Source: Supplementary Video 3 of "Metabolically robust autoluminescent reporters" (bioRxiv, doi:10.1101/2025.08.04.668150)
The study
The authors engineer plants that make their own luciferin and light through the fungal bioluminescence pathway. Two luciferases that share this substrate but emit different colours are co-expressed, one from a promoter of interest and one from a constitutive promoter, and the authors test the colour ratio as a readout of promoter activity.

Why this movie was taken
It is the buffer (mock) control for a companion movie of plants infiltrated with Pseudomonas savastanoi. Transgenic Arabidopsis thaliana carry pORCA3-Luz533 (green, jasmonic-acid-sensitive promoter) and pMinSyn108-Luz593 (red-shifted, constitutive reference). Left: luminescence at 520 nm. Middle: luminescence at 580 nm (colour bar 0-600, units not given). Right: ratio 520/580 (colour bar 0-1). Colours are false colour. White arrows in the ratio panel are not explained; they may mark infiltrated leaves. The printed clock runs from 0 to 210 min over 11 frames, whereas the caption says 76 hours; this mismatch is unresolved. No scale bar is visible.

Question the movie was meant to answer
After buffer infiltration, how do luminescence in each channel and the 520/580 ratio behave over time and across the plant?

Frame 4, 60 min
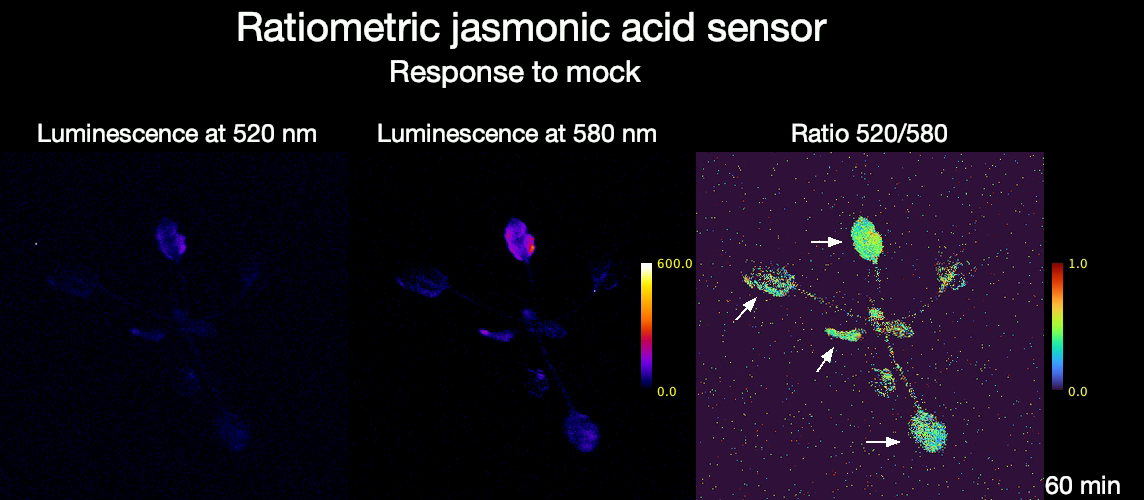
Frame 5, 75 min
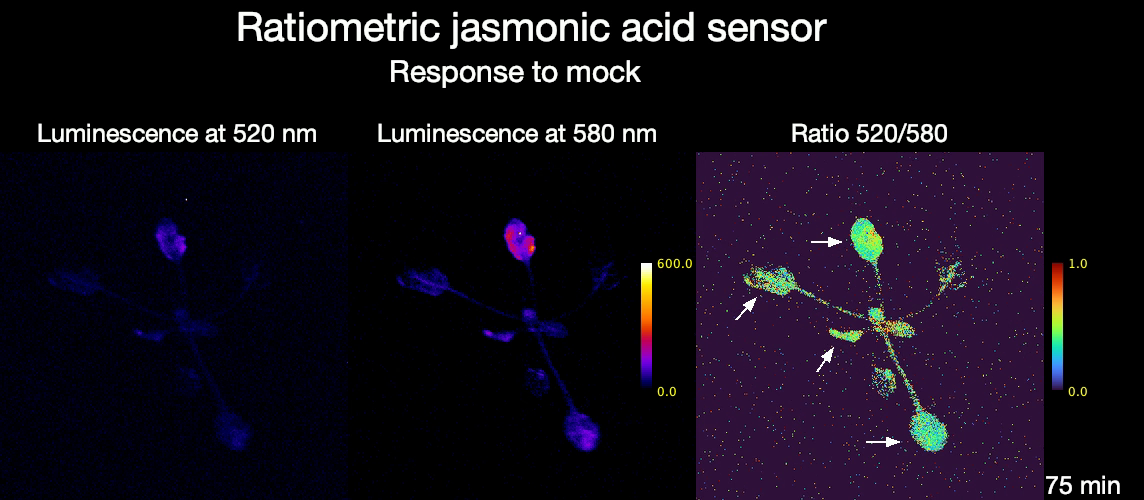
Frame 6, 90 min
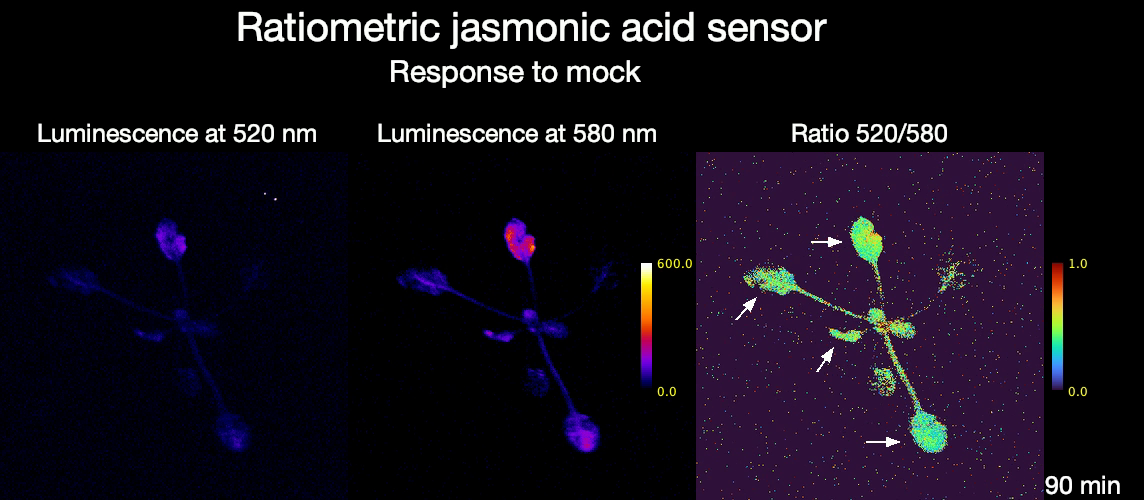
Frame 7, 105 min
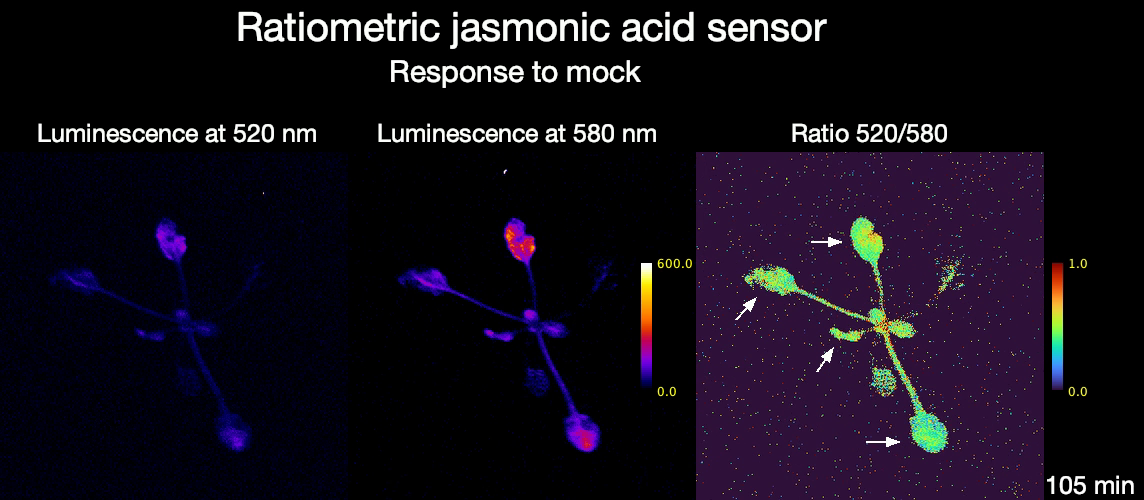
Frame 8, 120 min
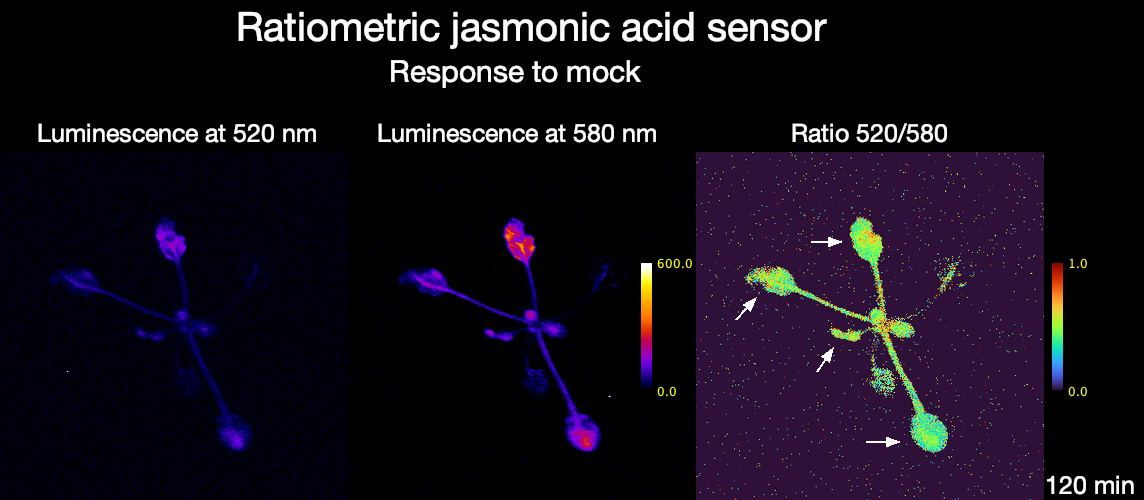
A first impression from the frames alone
The ratio may show hysteresis: higher when tissue dims than when it brightened. Seen: the left leaf drifts to about 0.5 as it dims, and the left and lowest petioles reach about 0.6 at 210 min after lower mid-range values while bright. The upper petiole also moves upward. Inference: the ratio may not fully cancel substrate. Luz533 and Luz593 could differ in affinity for luciferin, stability or oxygen dependence, so falling substrate or ageing protein would raise the ratio without jasmonate. A delayed vascular jasmonate response is the biological alternative. Low photon counts and an unsubtracted camera offset also push dim tissue, so rising and falling phases need comparison at equal Luz593 brightness.

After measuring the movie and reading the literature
Reporter ratio climbs with time, not with dimming
In all four arrowed leaves of one buffer-treated plant the green-to-red ratio of a jasmonate reporter rises over about two hours, whether the leaf is brightening or dimming, so dim light is not the driver; a mild response to infiltration is the likeliest cause but was not tested.

The control that would settle the cause is missing: no Arabidopsis with two constitutive luciferases, or without jasmonate perception, was filmed in this assay, and there is one mock plant. What follows separates what is seen from that untested cause.

The first reader saw the jasmonate reporter's green/red ratio end higher while tissue dimmed than while it brightened, and suspected that falling substrate biases the ratio. I decoded the luminescence panels and compared each tissue with itself at equal red brightness. The loop exists in both arrowed leaves that dim: the left leaf reads 0.35 rising and 0.48 at 210 min. Petioles are weaker. The left petiole jumps in one frame, and the lowest petiole's bright pixels do not rise at the end.

Dimming is not the driver. From 90 to 210 min the ratio rises in four of four arrowed leaves, two of which end brighter. Across nine regions, time explains the ratio, and the rate of brightening or dimming adds nothing. In the pathogen movie four of five dimming leaves show no rise over the same interval, one of them falling from 301 to 90 counts. The fifth, the strongest pathogen responder, dims and rises; alone it fits either view. The method clearly detects that response, 0.43 to 0.90.

The cause is less certain. A mild switching-on of the promoter by infiltration would make the ratio climb gradually while light follows its own schedule, drawing a loop without any enzyme hysteresis. Plants with the same promoter responded within 2.5 h primarily to wounding (PMC13376918). But several measurements weaken selectivity for infiltrated tissue. One unarrowed mock leaf and the rosette centre also rise between 90 and 150 min; only one of three unarrowed leaves is flat, and its bright pixels creep up from 0.31 to 0.34. The pathogen movie has a shared upward step at 75-90 min, even in a neighbouring leaf. The paper's constitutive pair in tobacco-relative leaves drifts up by about a fifth over nine hours, read by eye, though the cell-culture pair shows no sustained early rise. I put promoter induction at about 50% and promoter-independent drift at about 25%.

The source text calls the ratio stable, yet Supplementary Figure 14A plots the buffer ratio rising from about 0.41 to 0.50. The rise is therefore in the paper, unremarked, and a likely cause is in print. What is left is small: in this one plant the loop follows time, not dimming, and the mock control is not a flat baseline.

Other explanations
1. Falling substrate, or unequal decay, raising the ratio as tissue dims (first reader): about 7%. For: loops in 2 of 2 arrowed mock leaves that dim; one Video 4 leaf dims and rises. Against: 2 of 4 arrowed mock leaves rise while brightening; 4 of 5 dimming Video 4 leaves do not rise; red-only BY-2 cells drift down as light falls.
2. Promoter-independent drift after infiltration (maturation, spectral, filter or detector drift): about 25%. For: shared Video 4 step; unarrowed mock right leaf and centre rise; constitutive leaf pair rises about 15-20% in the first 9 h. Against: unarrowed lower mock leaf is flat in sums and Video 4 unarrowed leaves are flat from 90 min; the BY-2 constitutive pair shows no sustained early rise.
3. Low count, threshold and offset bias: about 10% for leaves, about 50% for petioles at 210 min. For: 580 stack thresholded before division; lowest petiole bright pixels fall 0.423 to 0.403; displayed leaf rises are smaller than decoded ones. Against: bright pixels rise in 4 of 4 arrowed leaves between 60 and 210 min.
4. Delay between 520 and 580 exposures: about 3%. It would fake a loop of this sign; rate term null with time included.
5. Late vascular jasmonate spread to proximal petioles and centre: compatible with explanation 1 above; about 10%, not resolvable.

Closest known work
Nearest: PMC13376918 (opened, passages read). Same: pORCA3-luciferase autoluminescent plants, wounding, P. savastanoi; JA lines respond within 2.5 h 'primarily to wounding itself', LC-MS confirmed jasmonic acid after wounding; constitutive lines also brighten at infiltration sites (attributed to phenylpropanoid metabolism). Different: single colour, mainly N. benthamiana in these passages, no ratio or matched-brightness comparison. Left as new: only that the loop in this plant follows time rather than dimming.
PMC6218591 (opened, passages read): wounding raises JA/JA-Ile in vascularly connected Arabidopsis leaves; hormone measurement, no luciferase.
PMC3387026 (abstract only): nonlinear substrate response in copepod luciferases; a precedent for rival 1 in other enzymes.
Searches found no paper on ratio hysteresis in fungal luciferases.

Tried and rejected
Exposure lag: no rate effect with time in the model. Additive 4-count offset: matched differences unchanged. Local annulus background: late petiole rise stays in mean sums but not in the lowest petiole's bright pixels. Decoder check: decoded 520/(ratio x 580) is about 0.83-0.94 in Video 3 and 0.72-0.92 in Video 4, so absolute values are not trusted. Video 4 channel shifts corrected, (-5,-1) px and about (2,6) px. Video 4 neighbour stem unusable. Video 2: decoded green/red falls with brightness because of the 100-count red display floor, while displayed ratio rises slightly with it; no significant rate term in either. Two claims from my first draft were narrowed after checking: that constitutive pairs show no upward drift (true by eye only for BY-2 cells, not for N. benthamiana leaves) and that unarrowed mock tissue is flat (only 1 of 3 leaves, and only in sums).

